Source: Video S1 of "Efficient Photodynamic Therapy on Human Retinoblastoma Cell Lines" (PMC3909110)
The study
The authors load cultured human retinoblastoma cells (WERI-Rb-1 and Y79) and normal human retinal pigment epithelium cells with the photosensitizer THPTS, a water-soluble, positively charged porphyrin activated by near-infrared light (760 nm laser, 60 J/cm2), and test how the cells respond.

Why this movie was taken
To follow living cells directly after THPTS was activated by light. It shows WERI-Rb-1 cells incubated with 100 µg/ml THPTS (3 h in the caption; the methods say 1.5 h). Bright-field imaging on an inverted microscope, one image every 30 s, starting 15 min after irradiation and lasting about 40 to 45 min (the text gives both). There is a single panel and no fluorescent marker; the paper gives no meaning to the pink and orange tints. The black arrowheads were added by the authors to mark places of interest and are not part of the sample. No clock or scale bar is visible in the frames supplied. The untreated control is not in those frames.

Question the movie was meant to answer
Does the appearance of the cells change in the period after light activation of THPTS, and if so how, where and when?

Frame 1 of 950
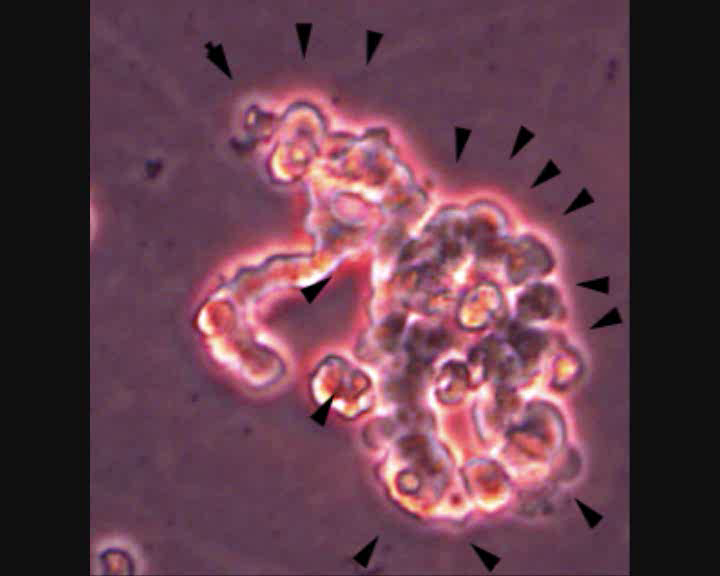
The system is a clump of WERI-Rb-1 cells, a human retinoblastoma line that normally grows in suspension as rounded cells held together in loose, grape-like aggregates. Each cell depends on an intact plasma membrane and ion pumps to hold its volume, on an actin cortex anchored to that membrane to hold its shape, and on mitochondria to power both. In other work, cationic photosensitizers like THPTS often collect in mitochondria or lysosomes. Light then drives them to make reactive oxygen, chiefly singlet oxygen, which damages lipids and proteins very close to where it forms. The movie asks whether that damage becomes visible as blebbing, shrinkage, swelling or lysis.

About 15 minutes after irradiation, the cells still form one connected aggregate: a compact main mass, a looser neck and a curved arm. Most have distinct edges and many keep bright phase-type halos, so wholesale lysis has not occurred. They already differ, though: many in the main mass look dark and granular, while others are refractile, and smooth, pale domes bulge from the margin beneath several arrowheads. These domes may be early blebs or simply rounded cells; without a pre-light image, only their later behaviour can tell.

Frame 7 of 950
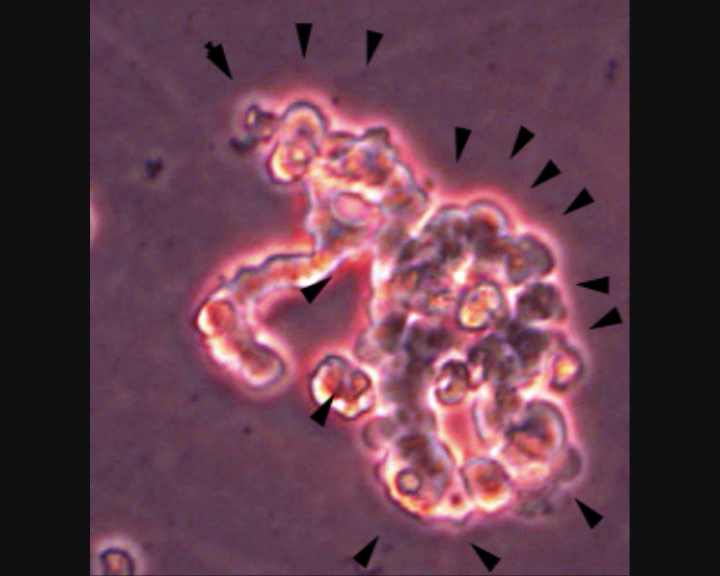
The aggregate shows no change between these frames: the pale domes on the margin, the dark granular cells of the main mass and the curved arm all keep their outlines and contrast. This says nothing about how stable the cells are, because the movie holds each exposure on screen for about 12 frames and these frames show one and the same moment.

The question of whether the domes are blebs therefore stays open. In other cells, a bleb inflates over about 10 to 30 seconds, when cytoplasm pushes out membrane that has come away from the actin cortex, and a re-formed cortex pulls it back over 1 to 2 minutes (PMC4632591). Sampling at 30 s could miss the fastest of these cycles, but it should catch domes that keep growing because the cortex or ion pumps have failed.

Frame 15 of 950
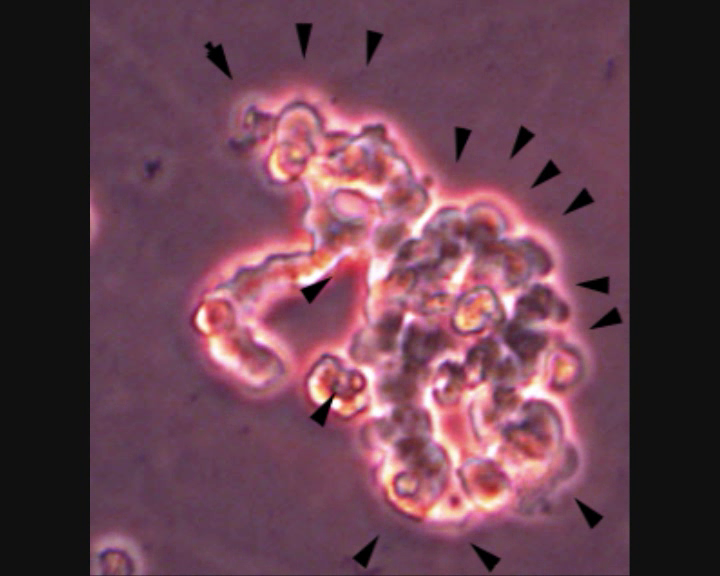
The cells are shifting and reshaping within the aggregate, not just drifting with it. The refractile cell in the main mass and the cells along its inner column move by up to about a tenth of a cell diameter, while the arm's end and the outer flank barely move and the isolated cell nearby moves least of all. Suspension-type cells grip the substrate and each other weakly, so this is probably passive loosening or settling rather than migration.

A few cells also change outline. A cell at the junction of neck and main mass now shows a rounder, clearer edge, and a dark cell on the outer flank has a small knob at its margin. Each could be a bleb, where pressure pushes out membrane freed from a weakened actin cortex, but cell rotation or a focus change could look the same, and one step cannot separate them. The large pale dome on the main mass keeps its size, so it is not inflating quickly here.

This is a single step to a new exposure, nominally 30 s later. The amount of change looks large for that time, so the real gap may be longer. No cell visibly bursts, and the clump stays joined.

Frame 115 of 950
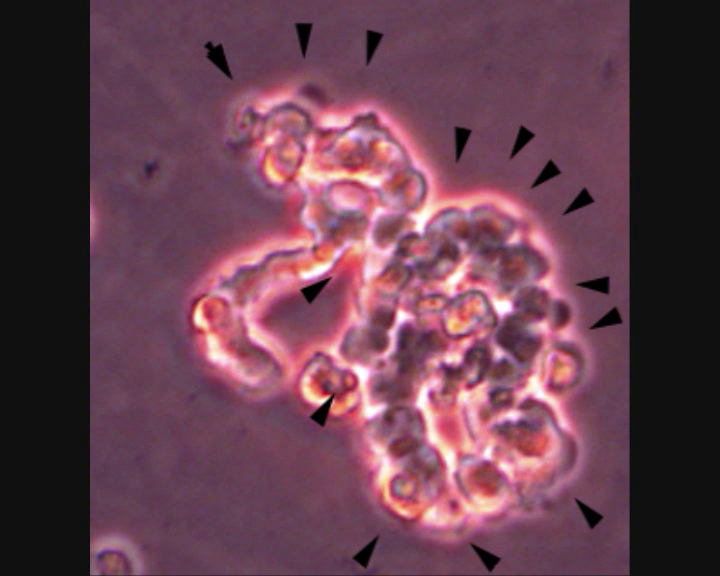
Individual cells are now changing shape at the aggregate's surface, probably because light-generated oxidants have weakened the link between membrane and actin cortex. Over roughly 4 to 5 minutes, a dark, rounded protrusion emerges gradually beside the paired cells at the tip of the neck. The knob on the outer flank rounds up early and then persists, which fits a bleb and makes a passing focus change less likely. In other cells, blebs usually retract within a minute or so as actomyosin reassembles beneath them, so this persistence suggests poor cortical repair, although a small cell emerging from behind its neighbour could look similar.

The response is uneven. A smooth lobe becomes rounder on the inner margin of the main mass, whereas the pale domes at its top and on the neck pair become flatter, by retraction or rotation. The aggregate drifts slightly but stays joined, and no cell visibly bursts, so the change so far is local reshaping rather than lysis.

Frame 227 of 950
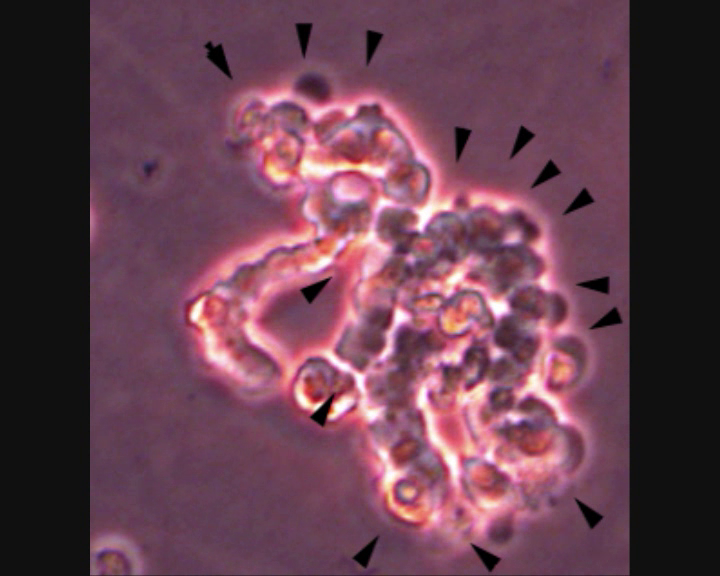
The cells are now blebbing at several places along the free margin, and the blebs grow over minutes instead of cycling. Over roughly 5 minutes, the dark protrusion at the neck tip swells several-fold from a low cap into a broad dome. The crescent on the lower outer flank also bulges further, and the refractile cell above it gains a wider pale rim. New protrusions appear in turn: one on the shoulder of the main mass, one at its lower end, a low cap on the neck between the paired cells and the broad neck cell, and late in the interval a small knob on the main mass's top edge.

Enlargement in place at separate sites makes blebbing more likely than small cells emerging from behind neighbours. The smooth interiors suggest cytosol with few organelles. Probably oxidised membrane has detached from the cortex and pressure, perhaps with water entry as ion pumps fail, outpaces actomyosin repair. The staggered onsets suggest that cells differ in damage or reserve. The domes hold their contents with no visible bursting, so their membrane still appears largely sealed.

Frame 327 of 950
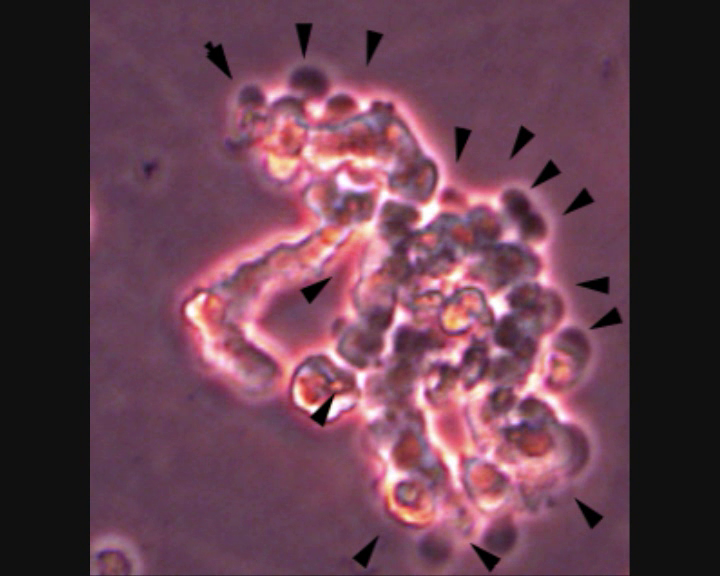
Blebbing is spreading to more cells, and most existing blebs keep their volume or grow, so membrane detachment still outpaces cortical repair. A new dark dome rises from the outermost cell at the neck tip, the low cap on the neck swells into a dome, and another bleb appears beside the earlier one at the lower end of the main mass, which itself enlarges. The shoulder protrusion becomes two-lobed, as if a second patch of membrane had come free beside the first. A small knob emerges on the inner margin around mid-interval. The first neck-tip bleb, by contrast, has almost stopped growing.

Two abrupt changes fall in consecutive exposures mid-interval. First, the compact dark knob on the outer flank turns into a broader, paler and lower crescent, as if its base had peeled further along the cell or part of its contents had leaked. In the next, a smooth pale body in the neck gives way to a bright gap; collapse, retraction or rotation are all possible. Both are strongest in the neck, shoulder and flank while the arm, inner margin and lower end change no more than usual, so these are probably local cell events rather than a gap in recording. The arm remains largely unblebbed, suggesting uneven damage or a slower response. Most blebs retain sharp edges and contrast, arguing against widespread lysis.

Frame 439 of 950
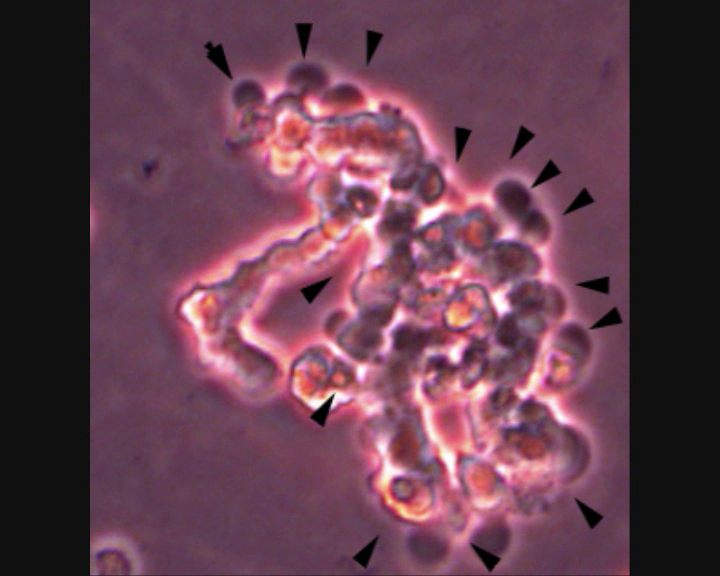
Blebbing continues mainly as slow growth of existing blebs, so pressure and probably water entry still outpace cortical repair in most affected cells. Over roughly 5 minutes, the outermost bleb at the neck tip rounds up, the third one along the neck broadens, the inner-margin knob becomes a distinct sphere, and the blebs at the lower end widen. On the shoulder, the upper lobe swells more than its neighbour, suggesting that adjacent membrane patches fill unequally.

The small knob on the top edge of the main mass behaves differently: it shrinks to a faint remnant around mid-interval. It may have retracted, which would mean some cortical contractility survives, but loss from focus or collapse is possible.

Two neck cells also change their bodies. The one at the junction becomes smaller in outline and rounder at about the same time, and another darkens around a bright centre. Contraction or condensation could do this, as could rotation. The arm shows no large blebs, and the aggregate stays joined without obvious bursting.

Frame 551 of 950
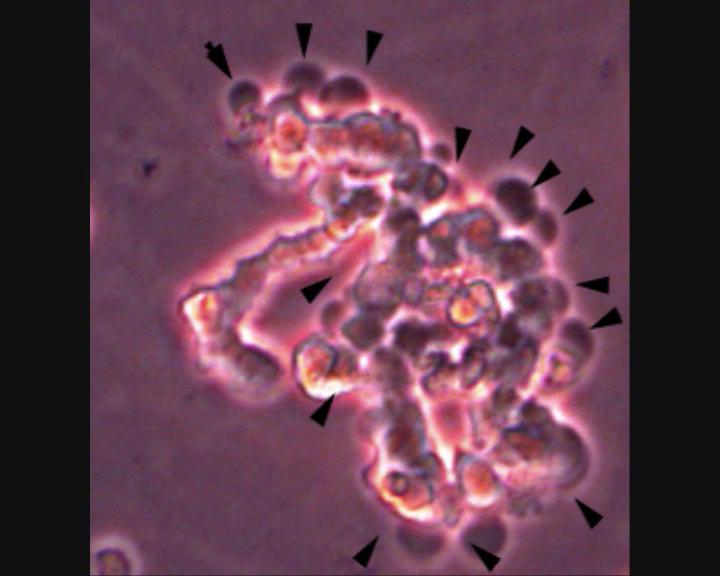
Blebbing is still starting at new sites while older blebs persist, so cortical failure has not run its course. A small knob emerges beside the neck junction early in the interval and stays, and the third bleb along the neck more than doubles in outline area as it swells into a full dome. Late on, a low pale crescent begins to lift from the free side of a pale cell on the inner margin. Pressure, probably with water entry, is still outpacing cortical repair at these sites.

Other blebs have slowed. The outer-flank crescent and the inner-margin knob widen only slightly, perhaps because pressure and membrane tension are near balance. On the shoulder, the upper lobe stays large while its neighbour becomes smaller and more separate. Fluid may have passed between them, but tilting could look the same.

Cell bodies are changing too: the small refractile lobe on the inner margin loses its crisp outline, and the dark neck cell loses its bright centre late on. Internal reorganisation or rotation could explain either. The arm remains without large blebs, and no cell visibly bursts.

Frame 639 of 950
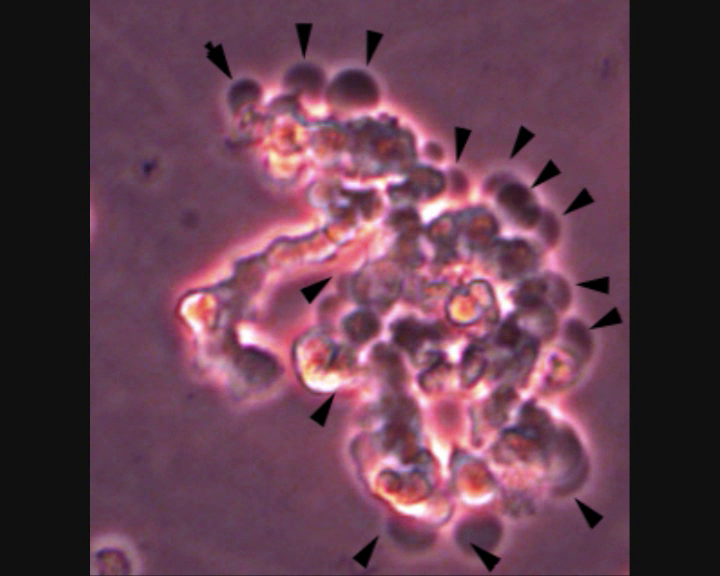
One neck cell now loses its normal appearance abruptly: within a single exposure around the middle of the interval, its smooth, refractile body turns dark and granular, and it does not recover. The large bleb above it, growing slowly until then, gains about a fifth of its outline area in that same exposure and goes on to a near-sphere, while the refractile neighbour nearer the neck tip changes much less. So sudden a change suggests a threshold event, perhaps membrane permeabilisation with water entry, or release of cortical tension that drives cytosol from the body into the bleb. A slip or rotation of the cell is also possible. The bleb itself stays dark and sharp-edged.

Blebbing also spreads. The faint remnant where the knob on the top edge of the main mass had shrunk swells again against the junction cell, by re-inflation or return to focus. A pale dome appears beside the shoulder's upper lobe, and the crescent on the pale inner-margin cell widens. Late on, the inner flank of the lower column sprouts small knobs, then a broader, thin-edged lobe. The neighbouring inner-margin knob pales over the last few exposures, so leakage, retraction or defocus are all possible.

In the arm's end cell the dark body becomes more compact as a pale zone widens at its margin, perhaps an early separation of membrane from cell body, although no large bleb stands out there yet. Most blebs keep their contrast, arguing against widespread lysis.

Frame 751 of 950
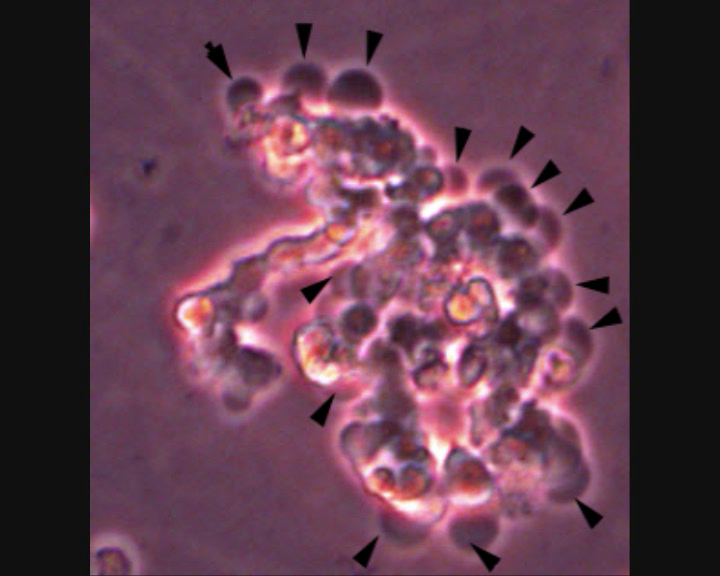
The arm has now begun to bleb, so its earlier quiet looks more like a delayed response than the resistance I first considered. Over roughly 5 minutes, a small knob emerges at the arm's free end and rounds into a dome. At about the same time, a pale sphere appears on its inner side near the refractile cell, then grows and persists. Perhaps these cells took less damage, or had more ATP or antioxidant reserve to delay cortical failure.

The thin-edged lobe on the lower column widens steadily into a broad, smooth dome, and the crescent on the pale inner-margin cell broadens while the cell keeps its own rounded outline, so pressure, probably with water entry, still outpaces repair there. The neck-tip blebs mostly hold their size, perhaps near a balance between pressure and membrane tension.

The knob beside the neck junction becomes smaller and fainter, and the older inner-margin knob fades too, through retraction, leakage or defocus. A refractile cell above the lower blebs darkens gradually, unlike the sudden change seen in the neck, which could mean slow loss or reorganisation of its contents. No cell visibly bursts, and most blebs keep their contrast.

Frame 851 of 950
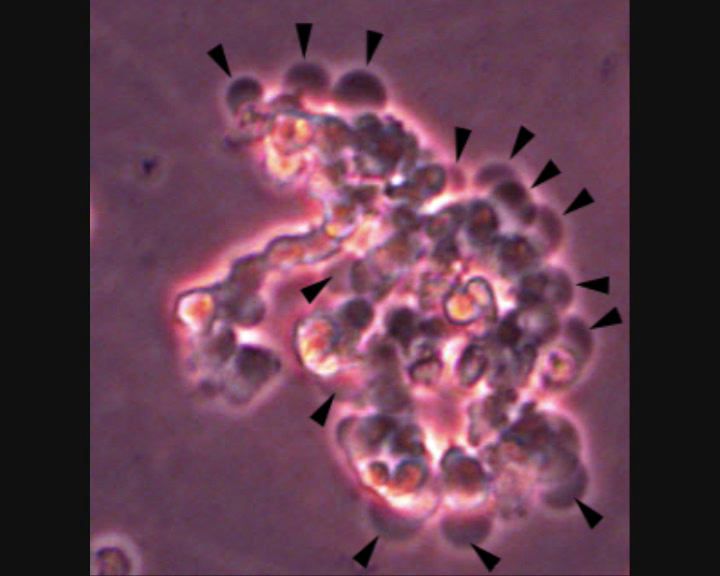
The late-responding arm is now the most active region, while most older blebs have reached a plateau. At the arm's free end, the dome broadens over roughly 4 to 5 minutes into a pale, thin-edged lobe beneath the dark terminal cell. It spreads sideways while its tip pulls back slightly, a bright cleft opens between the terminal cell and its neighbour, and a small dark knob stands out beside the lobe late on. The pale sphere on the arm's inner side persists and enlarges. Membrane is probably still separating from a failing cortex here, with water entry diluting the lobe's contents, though partial rotation of the end cell could exaggerate the widening.

Elsewhere, the neck-tip, shoulder and outer-flank blebs largely keep their size, without the collapse expected from widespread rupture or full retraction. Pressure and membrane tension may be near balance, with too little cortical contractility left to pull the membrane back. The lower blebs keep their width but look paler, and they shift together with the cells that carry them, so that movement is not new blebbing. On the inner margin, the pale cell loses its rounded inner outline as a bright gap opens beside it; contraction, leakage or tilt could do this. The knob beside the neck junction fades to a trace, and retraction, leakage and defocus remain inseparable. No cell visibly bursts.

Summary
WERI-Rb-1 cells keep their shape by balancing internal pressure, membrane tension and an anchored actin cortex, with ATP powering contraction and ion pumps. Light-activated THPTS probably oxidises membranes and mitochondria, where it accumulates in glioblastoma cells (PMC5641141), and upsets this balance. The movie contains 69 distinct exposures, and its last 100 frames hold the final one. At 30 s each they span 34 minutes; if the stated 40 to 45 minutes is right, some exposures were skipped. Times below give both readings, from 15 minutes after irradiation.

At the start the cells were already uneven, but few had clear protrusions. By about 20 minutes after irradiation (frame 115), blebs had emerged at the neck tip and outer flank. By 28 to 32 minutes (frame 327), they occurred on the neck, shoulder, lower end and inner margin, and most then grew over minutes and persisted. By 40 to 49 minutes (frame 639), large smooth domes lined the free margin, and one neck cell had turned dark and granular within a single exposure. The arm had clearly blebbed by 45 to 55 minutes (frame 751), and its lobe was still broadening at the last exposure, 49 to 60 minutes (frame 851), when many older blebs had plateaued. The aggregate stayed joined, with no visible bursting.

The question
Yes, the cells' appearance changes: they develop large, smooth, persistent blebs, mostly visible on surfaces facing the medium. Comparing frames 1, 115, 327, 639 and 851 shows this. Blebs start at the outer flank and neck tip, appear on the shoulder, lower end and inner margin, and reach the arm late. Several arrowheads that first point at empty medium later have blebs beneath them, so most starting pale domes were not the main response.

The movie answers where and in what order clearly for this aggregate, and when only approximately. The first 15 minutes are missing, the interior is hard to read, and without the control, light-activated THPTS cannot be established as the cause. Blebbing alone does not identify the death pathway.

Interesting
1. Most large blebs do not cycle: the neck-tip bleb grew for about 7 minutes or more and then held its size to the end. A knob on the top edge is an exception, shrinking and later swelling again at the same place, although focus could contribute. Persistence could mean cortical reassembly or contractility fails, perhaps through ATP loss. I am confident of the persistence, much less of the cause. Imaging LifeAct, myosin II and an ATP sensor, with ionic or osmotic manipulation, would separate cortical failure from water entry.

2. Neighbouring cells respond at different times: the arm lags the neck by over 20 minutes, and a refractile cell within the main mass stays bright to the end. Differences in THPTS uptake, antioxidants or light dose could explain this. I am fairly sure of the arm's delay. Measuring THPTS per cell before irradiation and relating it to bleb onset would test this.

3. One neck cell switches from smooth and refractile to dark and granular in a single exposure (frame 601), just as the bleb above it jumps in size, whereas a cell at the lower end darkens gradually over many minutes. The sudden switch could be membrane permeabilisation, or cytosol driven into the bleb. I am confident of the abrupt change but not of its cause, because a slip or rotation could contribute. Confocal imaging with a cytosolic dye, propidium iodide and annexin V, plus caspase inhibition, would test leakage and apoptosis.

